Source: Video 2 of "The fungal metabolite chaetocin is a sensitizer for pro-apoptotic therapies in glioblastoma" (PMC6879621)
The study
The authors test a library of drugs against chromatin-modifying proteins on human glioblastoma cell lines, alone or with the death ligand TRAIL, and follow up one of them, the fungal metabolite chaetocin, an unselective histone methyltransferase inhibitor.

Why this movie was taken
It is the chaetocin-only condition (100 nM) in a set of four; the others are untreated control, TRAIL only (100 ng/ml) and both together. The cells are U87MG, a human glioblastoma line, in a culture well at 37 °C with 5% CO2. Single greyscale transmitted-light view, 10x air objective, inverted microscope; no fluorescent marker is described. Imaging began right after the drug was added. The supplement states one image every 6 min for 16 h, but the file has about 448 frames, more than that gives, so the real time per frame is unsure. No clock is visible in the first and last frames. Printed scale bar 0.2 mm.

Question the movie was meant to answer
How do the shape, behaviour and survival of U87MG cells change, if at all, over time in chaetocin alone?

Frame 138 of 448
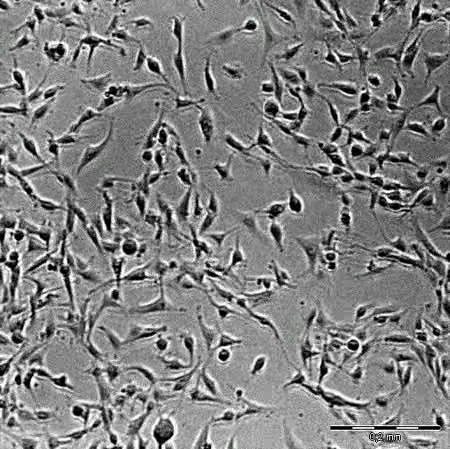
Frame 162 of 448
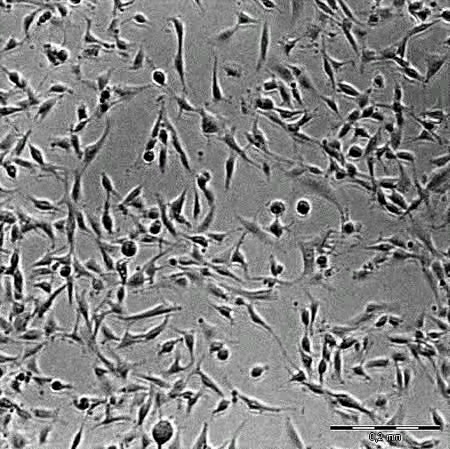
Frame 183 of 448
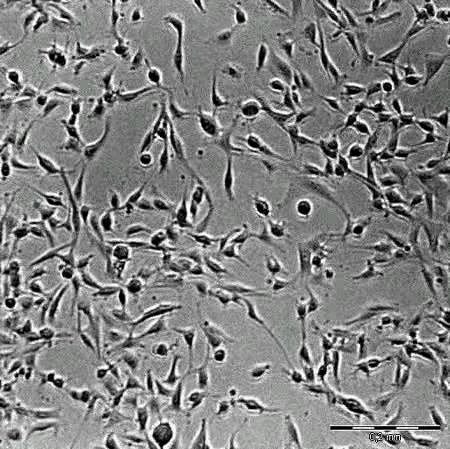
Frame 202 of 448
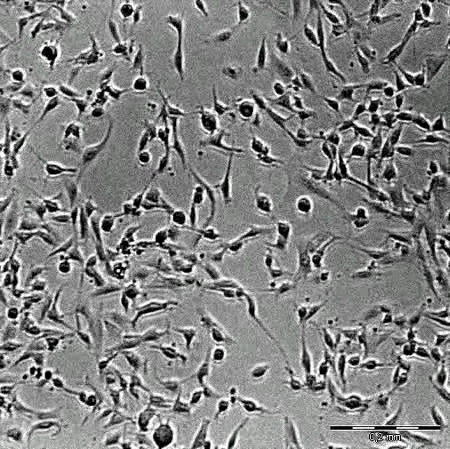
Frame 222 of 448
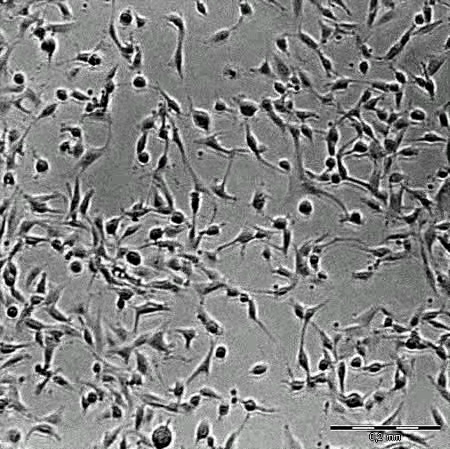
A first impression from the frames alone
A bubble-filled body persists for most of the movie, with many bright bubbles giving way to one large vacuole-like centre. Seen: a small wedge-shaped body under the large round cell already holds bright specks at frames 128-162. Large bubbles stand out at 192-205, draw into a string at 256-269, and a ring with one bright centre is present at 305-351. It looks bubbly again near 371, then stays a compact body with a bright hole to 448. Known: apoptotic cells usually bleb and break up much faster, whereas vacuolating deaths (paraptosis, methuosis) swell internal compartments. Inference: the bubbles may be fusing ER-, mitochondria- or macropinosome-derived vacuoles in one slowly dying cell, a different route from the rapid fragmentation elsewhere in the field. Continuity across about frames 269-305 is likely but not proven.

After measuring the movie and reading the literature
One long-lived bubbly cell, cause unknown
One drug-treated brain tumour cell carries bright bubbles for hours and later becomes or leaves a small dark body with one bright centre, but the bubbles do not steadily merge, and nothing here shows how or whether it died or that the drug was the cause.

Three tests that a death-route claim needs could not be made: no vacuole, viability or caspase marker exists for this movie, and the automatic search for similar bodies failed to pick out the target reliably. What follows is one body in one movie.

The body is real. In the chaetocin-only field a small wedge-shaped cell hangs below a large round one. From about frame 115 it holds several bright, dark-rimmed spots, and by 186-226 these look larger, though an area measure was too unstable to confirm this. The round neighbour shatters at about 188-192 and the bubbly body outlives it. The file is about 149 real images blended up to 448 frames, so the bubbly stage lasts roughly 6-7 hours if the movie covers 16 h.

It can be followed, with one brisk turn between real images 226 and 229. From 253 to 298 the bubbles are joined to a dark spindle, and at 299-301 the two part: a ring with a bright centre stays, and the spindle rounds up. These are later the final pair. Whether one cell split or two touching cells separated cannot be told.

Steady merging of bubbles does not hold. One dominant patch is seen in 6 of 6 sampled images at 235-250, several return at 253-299, and one dominates after about 325. The spot count shows a rise to 4.5 and then no trend, but it counts edge spots. The 'bubbly again' look near 371 falls on blended frames.

The ring stage alone is weak evidence of a special death. In one untreated cell a dark body with bright centre lasts about 14.5 h, though in a movie of different contrast. In the same-set control such a bright spot lasted only about 1.3 h, against about 5 h here, and no untreated cell I saw matched the multi-bubble stage. These points go against my reading, and the search was partial.

Vacuolar death predicts swelling and, for methuosis, fusing vacuoles and rounding without shrinkage. This body ends small and dark. Chaetocin is already known to produce vacuoles beside apoptotic forms in A549 cells and autophagy markers in glioma lines. The paper's passages I read mention no vacuoles, and the snapshots in Fig. 1e cannot show them.

I conclude that one cell probably carried vacuoles for hours. A separate death pathway is not supported, and a drug effect is untested. Dextran, an ER marker, propidium iodide, a caspase reporter and drug-free counts would decide.

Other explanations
1. Paraptosis- or methuosis-like vacuolar death (about 0.1). For: hours of bright spots, larger by eye at 115-226; one bright centre at the end; chaetocin is a known source of redox stress. Against: 1 cell; no sustained swelling or rupture seen; it ends small and dark; no steady fall in bubble number. Not tested: ER, macropinosome, caspase and membrane markers.
2. Autophagic or stress vacuoles under chaetocin (about 0.15). For: vacuoles and LC3 rise reported with chaetocin in other lines. Against: seen there by electron microscopy, blot or puncta, at 400-1000 nM, and not shown to be as large as these spots.
3. Uptake of fragments, or adhering debris (about 0.15). For: fragments lie around the site in frames 1-99 and the round neighbour shatters at 188-192. Against: the spots are bright while fragments here and in chaetocin+TRAIL are dark; spots precede the neighbour's break-up.
4. Different objects in sequence, or gaps between overlapping strands seen as holes (about 0.1 overall; about 0.2 for frames 229-299). For: the jump at 226-229; strands and a spindle overlap there. Against: a bright cluster is present in the real images on either side.
5. Blending or compression artefact: rejected for the body, accepted in part for 'bubbly again near 371'.

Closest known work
Nearest: PMC3261675 (opened, passages): chaetocin 400 nM, 24 h, A549; electron microscopy shows apoptotic forms plus occasional double-membrane and filled autophagic vacuoles; killing not blocked by zVAD or autophagy inhibitors. Same: chaetocin, vacuoles beside apoptotic forms. Differs: line, dose, no live tracking.
PMC5399187 (opened, passages): chaetocin raises LC3-II in hepatoma and in T98G and U251MG glioma lines; zVAD blocks death in hepatoma lines. Differs: no phase-bright vacuoles in the passages read.
PMC3118192 (opened, passages): methuosis in U251 by MIPP; time-lapse of phase-lucent macropinosomes fusing, then rounding and detachment without shrinkage. Differs: other drug; swelling, not shrinking.
Search abstracts only: PMC5520731, NIM811 vacuolation in glioblastoma; PMC10480197, osimertinib paraptosis in glioblastoma.
Left as new: only an hours-long live record of one such U87MG cell at 100 nM chaetocin.

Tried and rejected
Automatic search for clusters of enclosed bright spots: the first version mostly picked gaps between cells. A rounder-spot version (its first run, a check, printed no numbers) gave 50 cluster-frames in the chaetocin movie, 40 in its control and 52 in chaetocin+TRAIL, over 149 images each, and 120 of 144 sampled images in both chaetocin and control of the ABT263 set, 51 in the FasL-set chaetocin movie. It found the target only at scattered frames and mostly false hits elsewhere, so it shows neither equality nor difference. A mottled spindle in the main movie (x about 208, y about 130, frames 84-201) had no large bright bubbles and is not counted as a repeat. The largest-spot area was dropped as unstable.

